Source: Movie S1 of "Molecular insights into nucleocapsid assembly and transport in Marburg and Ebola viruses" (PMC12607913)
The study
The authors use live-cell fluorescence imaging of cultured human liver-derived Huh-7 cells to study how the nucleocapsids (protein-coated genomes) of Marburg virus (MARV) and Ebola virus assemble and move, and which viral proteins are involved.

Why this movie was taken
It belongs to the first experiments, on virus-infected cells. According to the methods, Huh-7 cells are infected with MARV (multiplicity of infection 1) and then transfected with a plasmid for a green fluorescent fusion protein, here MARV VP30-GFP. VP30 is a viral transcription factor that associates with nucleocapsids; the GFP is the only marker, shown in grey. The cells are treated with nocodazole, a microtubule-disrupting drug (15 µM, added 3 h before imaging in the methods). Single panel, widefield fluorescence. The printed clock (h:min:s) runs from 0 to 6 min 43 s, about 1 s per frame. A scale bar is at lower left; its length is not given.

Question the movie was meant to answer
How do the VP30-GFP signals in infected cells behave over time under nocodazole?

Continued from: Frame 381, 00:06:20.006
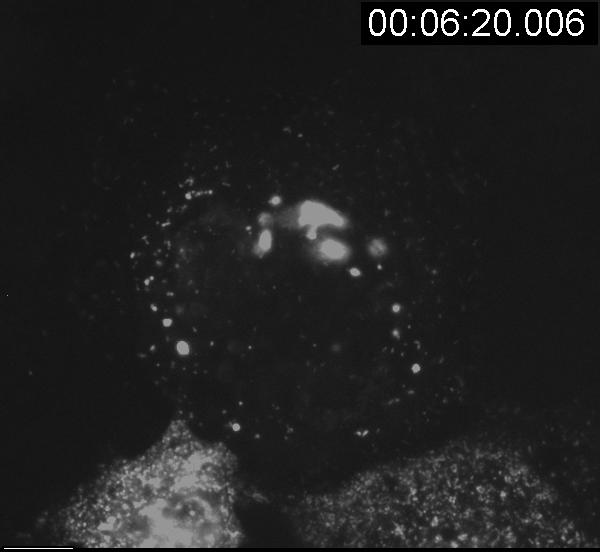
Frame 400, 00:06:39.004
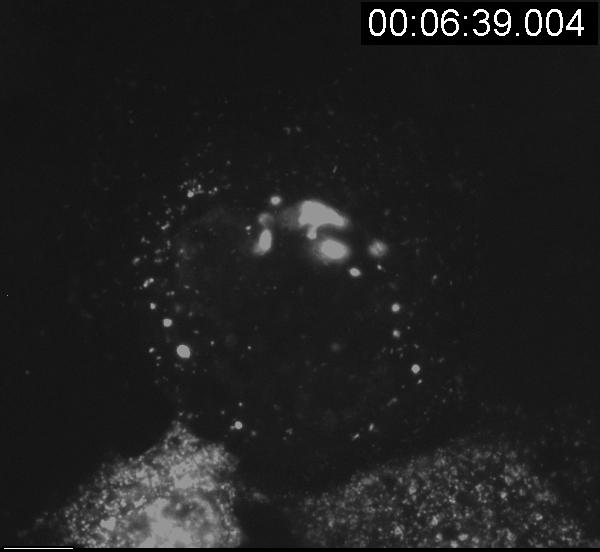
The probable nucleocapsid and its companion separate, so whatever held them together was a reversible tether or shared pocket at most. The V flattens by about 386 s, and by 390 s two distinct VP30-positive rods lie apart by more than one rod length, one displaced inward and the other toward the neighbouring cell. Both are slanted along the line between them, so each probably moved end-on. Opposite headings are hard to explain by bulk flow and fit separate actin pushes, although diffusion after release could cover this distance. The gap then changes little through 399 s, another short burst followed by a pause without intact microtubules. On the far flank a dim particle also moves steadily for about three lengths from 389 s.

The nearly straight row on the upper flank breaks into a scattered cluster, which weakens my suggestion of a stable actin bundle. The biggest flank body shifts by a fraction of its diameter and keeps its oval form on a more slanted axis, favouring rotation over deformation. The lower rounded body creeps slightly inward with its lobe still attached on the side facing the neighbouring cell, and the large inclusions remain anchored.

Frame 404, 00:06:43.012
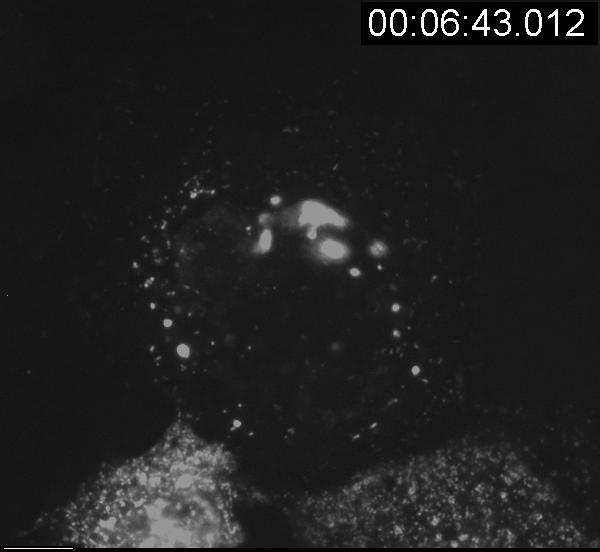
The system ends much as it has behaved throughout, with the large assembly sites held in place and small VP30-positive particles mobile under nocodazole. The two rods near the lower edge stay apart, the inner one edging only slightly farther away, so their separation outlasted the initial burst but has not become a sustained run. A small dot beside the lower rounded body shifts slightly toward it and ends elongated and nearly level, as a rod would on turning.

The lobe of the lower rounded body stays attached and swings to the lower side facing the neighbouring cell, becoming more distinct within about three seconds. Its long residence favours a tethered particle.

Taken together, most particles wander within a small region, but some travel many of their own lengths, end-on and along curved paths, without intact microtubules. Intermittent actin pushing fits both the long runs and the short, reversing ones, but actin is unlabelled and microtubule loss is not shown directly, so the motor remains inferred. One rod separated from the edge of a large inclusion, which could be release or a particle passing by. No budding was clearly seen.

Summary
Marburg virus gathers nucleocapsid proteins in cytoplasmic inclusions. From other work, finished nucleocapsids leave as short rods pushed by actin tails at one end (PMC12886712). VP30-GFP marks both populations here, and nocodazole should have removed microtubules.

The large inclusions stayed anchored for all 6 min 43 s, shifting by less than half a rod length. Smaller rounded bodies were less fixed. The lower one crept about two to three diameters toward the neighbouring cell by 5:45, and the upper-flank one travelled several diameters down the flank by 3:18.

Most small particles wandered in place; about one in seven of those followed for 40 s or more moved persistently. The longest runs covered about 7 rod lengths at 36–47 s, 11 at 80–98 s, 15 at 129–165 s and 11 at 330–378 s. These rods kept their long axes on their paths. Brighter rods near the lower edge made shorter, reversing runs, at 64–79 s and 179–198 s; a pair there moved together at 362–370 s and parted by 390 s. One rod separated from a large inclusion's edge at 304–310 s and travelled about ten lengths outward by 360 s. No budding appeared.

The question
The movie answers it well for behaviour: large inclusions stay put, most small particles wander, and a minority make long directed runs under nocodazole. The 36–47, 80–98, 129–165 and 309–360 s intervals show this best. If rods are about 0.9 µm long, the runs reach roughly 0.4–0.7 µm per second, close to the 0.1–0.5 µm per second reported for infected cells (PMC6923871). Still neighbours and opposite headings argue against flow, and the straight, end-on paths against diffusion.

Intact microtubules are therefore probably not needed for long-distance movement, as reported before (PMC6923871). The motor is not shown, because actin is unlabelled and microtubule loss is not displayed. In companion movies of cells transfected with nucleocapsid proteins, VP35-GFP particles make many straight runs in nocodazole and almost none in cytochalasin D, which points to actin, though in a different system. There is no untreated infected cell here, so normal speed and frequency cannot be judged.

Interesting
Rods repeatedly approach, overlap and leave one large inclusion. One merged with its lower margin by 141 s and reappeared at its outer side by 148 s; another overlapped the lower tip at 264 s, and a rod emerged at 304–310 s. This could be release and recapture, or nucleocapsids skirting a condensate. Confidence is high for the overlaps and low for their meaning. Fast three-dimensional imaging with NP labelling would separate these.

The lower rounded body carries a lobe that swings around it for most of the movie, indistinct mainly at 3:30–3:57 and around 5:25, without visible departure. A tethered or incompletely released nucleocapsid is possible. Confidence is moderate for prolonged association and low for a tether. Correlative electron tomography could show whether a rod is attached.

The brighter neighbouring cell's border narrows into a pointed peak toward the central cell by 6:43. It may be retracting around an adhesion, since microtubule disruption releases GEF-H1 and activates Rho in other cells (PMC11217342), or extending a protrusion. The shape change is fairly certain, its cause is not. Membrane labelling, ROCK inhibition, and uninfected and untreated controls would separate drug from virus effects.

